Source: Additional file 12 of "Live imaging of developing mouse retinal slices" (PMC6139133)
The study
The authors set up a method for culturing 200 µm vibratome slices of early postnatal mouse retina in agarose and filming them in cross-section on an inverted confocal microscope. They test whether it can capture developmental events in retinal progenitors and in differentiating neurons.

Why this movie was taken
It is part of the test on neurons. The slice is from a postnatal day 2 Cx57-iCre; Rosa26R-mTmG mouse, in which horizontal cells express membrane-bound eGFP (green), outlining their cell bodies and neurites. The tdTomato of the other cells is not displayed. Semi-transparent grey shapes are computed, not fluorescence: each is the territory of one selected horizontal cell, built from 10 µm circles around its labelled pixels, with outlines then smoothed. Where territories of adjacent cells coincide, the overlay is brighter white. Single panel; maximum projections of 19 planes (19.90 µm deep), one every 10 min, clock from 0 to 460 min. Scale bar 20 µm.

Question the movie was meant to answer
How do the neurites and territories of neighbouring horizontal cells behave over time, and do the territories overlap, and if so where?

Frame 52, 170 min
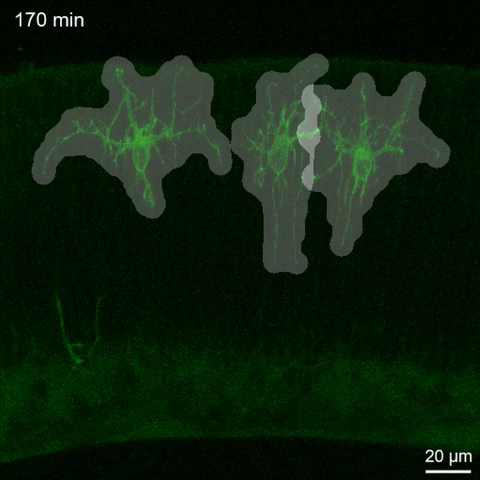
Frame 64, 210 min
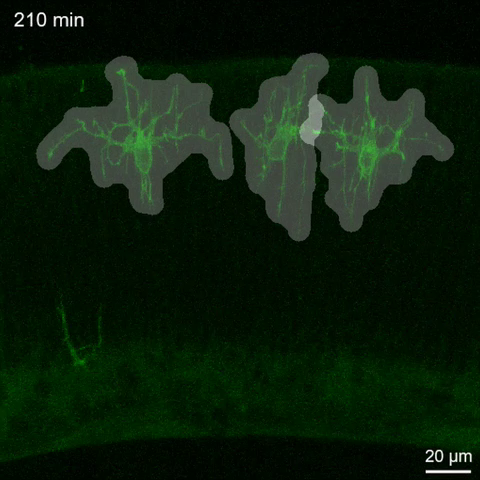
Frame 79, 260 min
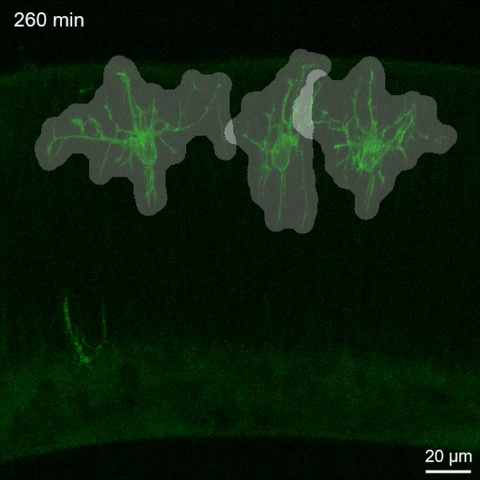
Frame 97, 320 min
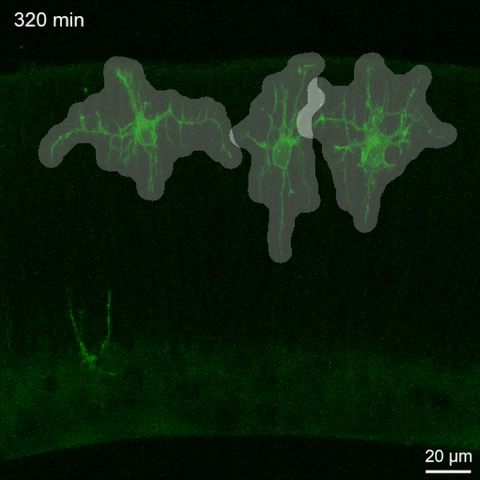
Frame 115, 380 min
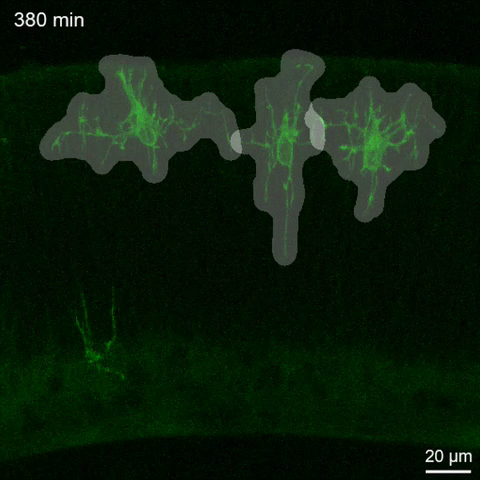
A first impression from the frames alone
Horizontal-cell bodies end nearer the apical surface, moving in cell-specific steps. Seen: the middle and right somata rise about 5 µm between roughly 170 and 200 min. The left soma rises later, mostly 260–310 min. All three end about 8–10 µm nearer the apical surface, while the apical rim and the top of the inner plexiform layer stay almost level. Different timing in cells of one slice argues against plain drift. Established: horizontal cells reposition to a final layer during development, and vertical return movements are described in zebrafish. Inference: late, saltatory positioning may be under way at the same time as territory formation, so part of the change in overlap could follow from moving cell bodies rather than from repulsion. The movie was made to look at neurites and territories, so this is additional.

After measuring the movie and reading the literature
Young retinal nerve cells shuffle towards the surface
In one slice of newborn mouse retina, 3 of 3 tracked horizontal-cell bodies moved in short bursts, some with reversals, and ended 7–8 µm nearer the outer surface, by steps the tissue beside them did not make, although the paper says such cells moved little.

Horizontal cells must settle at one depth in the retina while spacing themselves sideways. The source paper filmed them at P2 and says the cell bodies showed little movement. The first reader saw them rise. What cannot be tested comes first: there are only projections, so no 3D tracking, and no perturbation, so cause is open.

The rise is seen in 3 of 3 cells of one slice. Tracks from Additional file 9 (same slice, tdTomato, no overlay) and from the overlay movie agree (r 0.98–0.99). Relative to the apical rim, the left, middle and right bodies end 8.3, 7.3 and 7.6 µm higher. The course is stepwise: the left sinks nearly 5 µm, then climbs about 11 µm between 200 and 310 min; the middle rises, slips back 2.9 µm, and rises again; the right rises, sinks, and rises in small steps. The middle and right cells share a 2.8 µm step at 170–200 min, so timing is only partly cell-specific.

The reader's refutation test could be run because Additional file 9 shows the neighbours. In 8 of 8 short windows the adjacent tdTomato did not make the soma's step, while the same measure recovered an imposed one at least in part. For example, the left cell moved −24 px and its neighbours −3.9. These windows were picked from the soma tracks.

Several measurements go against a simple reading. The top of the IPL is not level but rises 5–6 µm. Pooled by depth, tdTomato drifts apically by 0.3–4 µm over the film. The slice slides and shears. Some of the net rise may therefore be passive; the steps are not. In Additional file 11, 2 of 2 cells move radially by about 9 µm but mostly return, with a drifting rim and no tdTomato. A lasting rise was not repeated.

The proposed link to territory overlap failed for radial movement. In the one pair tested, vertical soma shift alone leaves overlap unchanged, while actual overlap falls to 22 µm²; lateral shift explains a variable part.

Fig. 7b plots distance between territory centres, not soma depth, so the paper does not report this. The nearest opened paper is Chow 2015: zebrafish horizontal cells return apically with direction changes and fine-tune depth by 8.2 ± 8.3 µm in 12 h. Mouse rod nuclei make similar jumps. What is left as new is live traces from three mouse cells at P2; older mouse papers could not be opened.

Best reading: late fine-positioning in depth, about 55%. Local pushing and culture stress remain open.

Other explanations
1. Local pushing by neighbouring nuclei, finer than my blocks. For: passive displacement is proposed for slow basal movement of mouse rod nuclei; M and R, which are adjacent, step together. Against: nothing direct. Untested. About 15%. It would still be real soma movement.

2. Culture stress or retraction, above all L, which ends with a thick apical process and reduced lower arbor. For: arbors shrink; authors see artefacts by 48 h. Against: authors report up to at least 16 h without obvious death. Untested. About 15%.

3. Neuroblastic-layer thinning or IPL growth carrying somata. For: IPL top rises 5–6 µm, tdTomato rows drift apically 0.3–4 µm. Against: 8 of 8 short windows and the reversals. About 8% as the main cause; likely a part of the net rise.

4. Whole-slice drift, tilt or out-of-plane motion. For: the slice slides and shears; no z data. Against: stable rim, opposite movements, still neighbours. About 7%. A purely out-of-plane change of one cell cannot be excluded.

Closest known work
NEAREST, opened: PMC4529032 (Chow 2015). Zebrafish horizontal cells overshoot basally, return apically, change direction, and in the first 12 h of phase 3 move 8.2 ± 8.3 µm apically, with fine-tuning of depth. Same: cell type, direction, size, reversals. Differs: fish, in vivo. It cites mouse fixed-tissue support (Huckfeldt 2009). What is left as new: live traces in mouse, at P2, in cells already bearing lateral and vertical neurites.

PMC9208757 (Amini 2022; opened): zebrafish horizontal cells migrate bidirectionally and amoeboid-like, changing direction and shape. Not mouse.

PMC8356022 (opened): mouse P1–P10 rod nuclei make rapid apical and slow basal moves. Same tissue and age; different cell.

PMC5767219 (review; opened): returned passages covered layers and birth order only.

PMC6139133 (source; opened): says little movement.

Edqvist and Hallböök 2004 and Huckfeldt 2009: seen only as citations, so prior mouse reports cannot be excluded.

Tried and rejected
Rim detection in the main movie's green channel jumped and was dropped. The first right-cell track locked onto neurites and was replaced by a constrained one; late in the film the ring is crowded by neurites, so R's endpoint is less sure. Single-block tdTomato tracking in the radial texture was unreliable in y, with NBL blocks scattering from −36 to +22 px. Depth-pooled tracking recovered roughly three quarters of a synthetic drift at rows 120–140 and is used only as evidence against my reading. Territory splitting by components failed and was replaced by a cut along the overlap band. Overlap against soma distance: r = −0.59, but 0.06 after detrending, so no frame-by-frame link.

